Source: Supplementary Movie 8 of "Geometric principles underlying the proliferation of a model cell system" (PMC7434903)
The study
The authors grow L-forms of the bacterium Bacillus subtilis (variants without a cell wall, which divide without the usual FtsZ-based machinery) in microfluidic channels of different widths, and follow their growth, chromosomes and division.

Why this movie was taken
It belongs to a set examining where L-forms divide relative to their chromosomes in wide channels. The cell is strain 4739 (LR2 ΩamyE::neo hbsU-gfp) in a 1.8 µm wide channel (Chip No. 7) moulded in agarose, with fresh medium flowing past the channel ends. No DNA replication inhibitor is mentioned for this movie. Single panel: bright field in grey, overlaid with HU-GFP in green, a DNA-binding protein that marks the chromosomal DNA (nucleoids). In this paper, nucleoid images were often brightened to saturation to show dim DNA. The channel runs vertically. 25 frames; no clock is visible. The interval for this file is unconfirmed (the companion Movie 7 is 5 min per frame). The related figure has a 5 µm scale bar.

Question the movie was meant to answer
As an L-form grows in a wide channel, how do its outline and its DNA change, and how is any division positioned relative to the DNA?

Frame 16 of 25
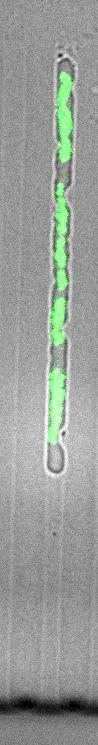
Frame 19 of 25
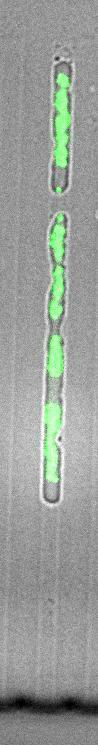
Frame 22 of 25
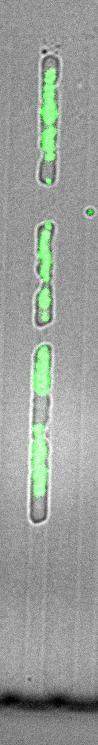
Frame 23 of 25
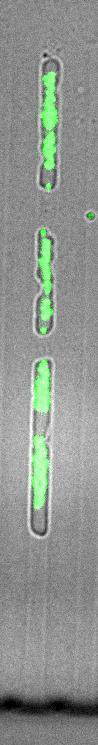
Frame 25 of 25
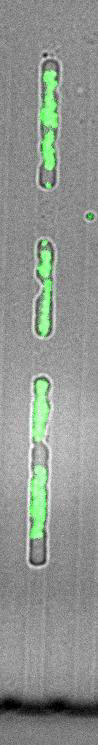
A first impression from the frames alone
HU-GFP specks stay pinned at both new poles after the first cut. Frames show a small HU-GFP patch left in the neck at frames 17-18 while the distal DNA mass it came from (a thin tail at frame 16) moves on. After scission (frame 19) a speck sits at the extreme tip of each facing pole. Both persist to frame 25 and travel with their poles. The proximal speck never rejoins its nucleoid across a DNA-free zone. The speck at the middle cell's second-cut pole behaves differently and merges with the main DNA by frame 25. Inference: the closing neck caught a lagging DNA tail, cut or trapped it, and left the ends attached to the sealed membrane. Free DNA would be expected to wander or merge. Persistence for about six intervals also raises the question of why severed ends are not visibly degraded.

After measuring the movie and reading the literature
DNA specks left at freshly cut cell ends
When one wall-less bacterium pinched in two across a strand of its DNA, a small blob of DNA-marker signal stayed at each of the two new ends for the remaining half hour of film; the paper's authors already describe the two blobs.

What cannot be tested comes first: this movie has no membrane dye, DNA dye or damage marker, and its green is saturated. Cutting of the DNA, its attachment to the membrane and its resistance to breakdown are therefore all inference.

Wall-less Bacillus subtilis cells divide by membrane pinching without the usual division ring. In this movie the first pinch closes on DNA. At frame 16 a tail of the distal DNA mass reaches into the neck; by frame 18 it is a patch nearly separate from that mass (green dips to 11 display units, against about 115 in the patch). At frame 19 the cell has split and green signal lies at both facing poles.

The count is one division in one cell. At the proximal pole a separate speck is present in 7 of 7 frames, 4.6-6.0 pixels from the pole's halo, and stays separate down to a very low threshold. At the middle pole it is separate in only 2 of 7 frames, or 4 of 7 at a higher threshold; otherwise it joins the nucleoid. DNA does stay at that pole as the pole moves 25 pixels. The first reader's description is thus firm for one pole and only partial for the other.

Three inferences go too far. Attachment to the sealed membrane is not shown: in E. coli, plasmids collect at poles through exclusion by the nucleoid, without a tether. A thin link to the chromosome is not excluded; the proximal gap also narrows from 17 to 11 pixels as the nucleoid approaches. The second cut is no clean contrast, because its neck had little DNA signal and the lobe stays polar while the nucleoid grows to meet it. The integrated signal did not give a clean conserved split either.

The finding is in the paper. Supplementary Fig. 4 marks these two specks with arrowheads, and its legend says the chromosome appeared bisected 'with two small lobes of DNA ... retained at the extreme ends'; the movie description says the same of frame 19. Its HU-GFP panels show them at 90 and 105 min. The text counts 4 such divisions in 45.

No opened movie repeats the paired specks (0 of 4). Movie 7 has a larger one-sided lobe that rejoins its nucleoid. A guillotined fragment in Corynebacterium was degraded, so persistence here is a mild contrast. What remains new is a short persistence record at one or two poles of one cell.

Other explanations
1) Lobes still joined to the chromosome by DNA (about 50%; overlaps the best explanation, likelier for the middle pole). For: the middle speck is joined in 5 of 7 frames at threshold 40 and 3 of 7 at threshold 50; the proximal gap shrinks from 17 to 11 px. Against: the proximal speck is separate down to threshold 10 in 7 of 7 frames, and no bridge is visible in the grey HU-GFP panels at 90 and 105 min. Neither excludes a single duplex. 
2) Severed fragment bound to or caught in sealed membrane (about 15%). For: 7 of 7 frames at the proximal pole; DNA stays at the moving middle pole. Against: no membrane marker; small side-to-side shifts; exclusion predicts the same. 
3) HU-GFP aggregate without DNA (about 8%). For: aggregates tend to collect at poles (abstract). Against: continuous with the nucleoid in frame 16. 
4) Display artefact (about 2%). For: saturated overlay, coarse colour. Against: specks are visible in the separate grey HU-GFP panel.

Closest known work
Nearest: PMC7434903 (opened; the source): same cell, same event, same reading. What is left is only the frame-by-frame persistence in one cell. 
PMC3566199 (opened): Corynebacterium glutamicum without parB; a septum guillotines part of the nucleoid, and the fragment is then degraded. Differs: walled cell, septum, fragment lost. 
PMC5345879 (opened): E. coli with misplaced division; FtsK pumps trapped DNA clear, and earlier guillotining proposals are cited. Differs: DNA cleared. 
PMC3902917 (opened): E. coli plasmids sit at poles by nucleoid exclusion. Differs: plasmids, but explains polar DNA without a tether. 
PMC4123723 (abstract only): protein aggregates settle at poles by nucleoid occlusion.

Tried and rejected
Own first count corrected: I had called the middle speck separate in four frames; the segmentation gives 2 of 7 at threshold 40 and 4 of 7 at threshold 50. Stage drift as the cause of pole tracking: possible for the proximal pole, not enough for the 25 px move of the middle pole. Bridge search: none found across the proximal gap, but a thin strand would not show. Equal split of the patch: not trusted, because of clipping and the truncated frame 19 box. Second cut as a contrast: rejected. Movie 9 as a control: rejected, it shows material spilling into channels.

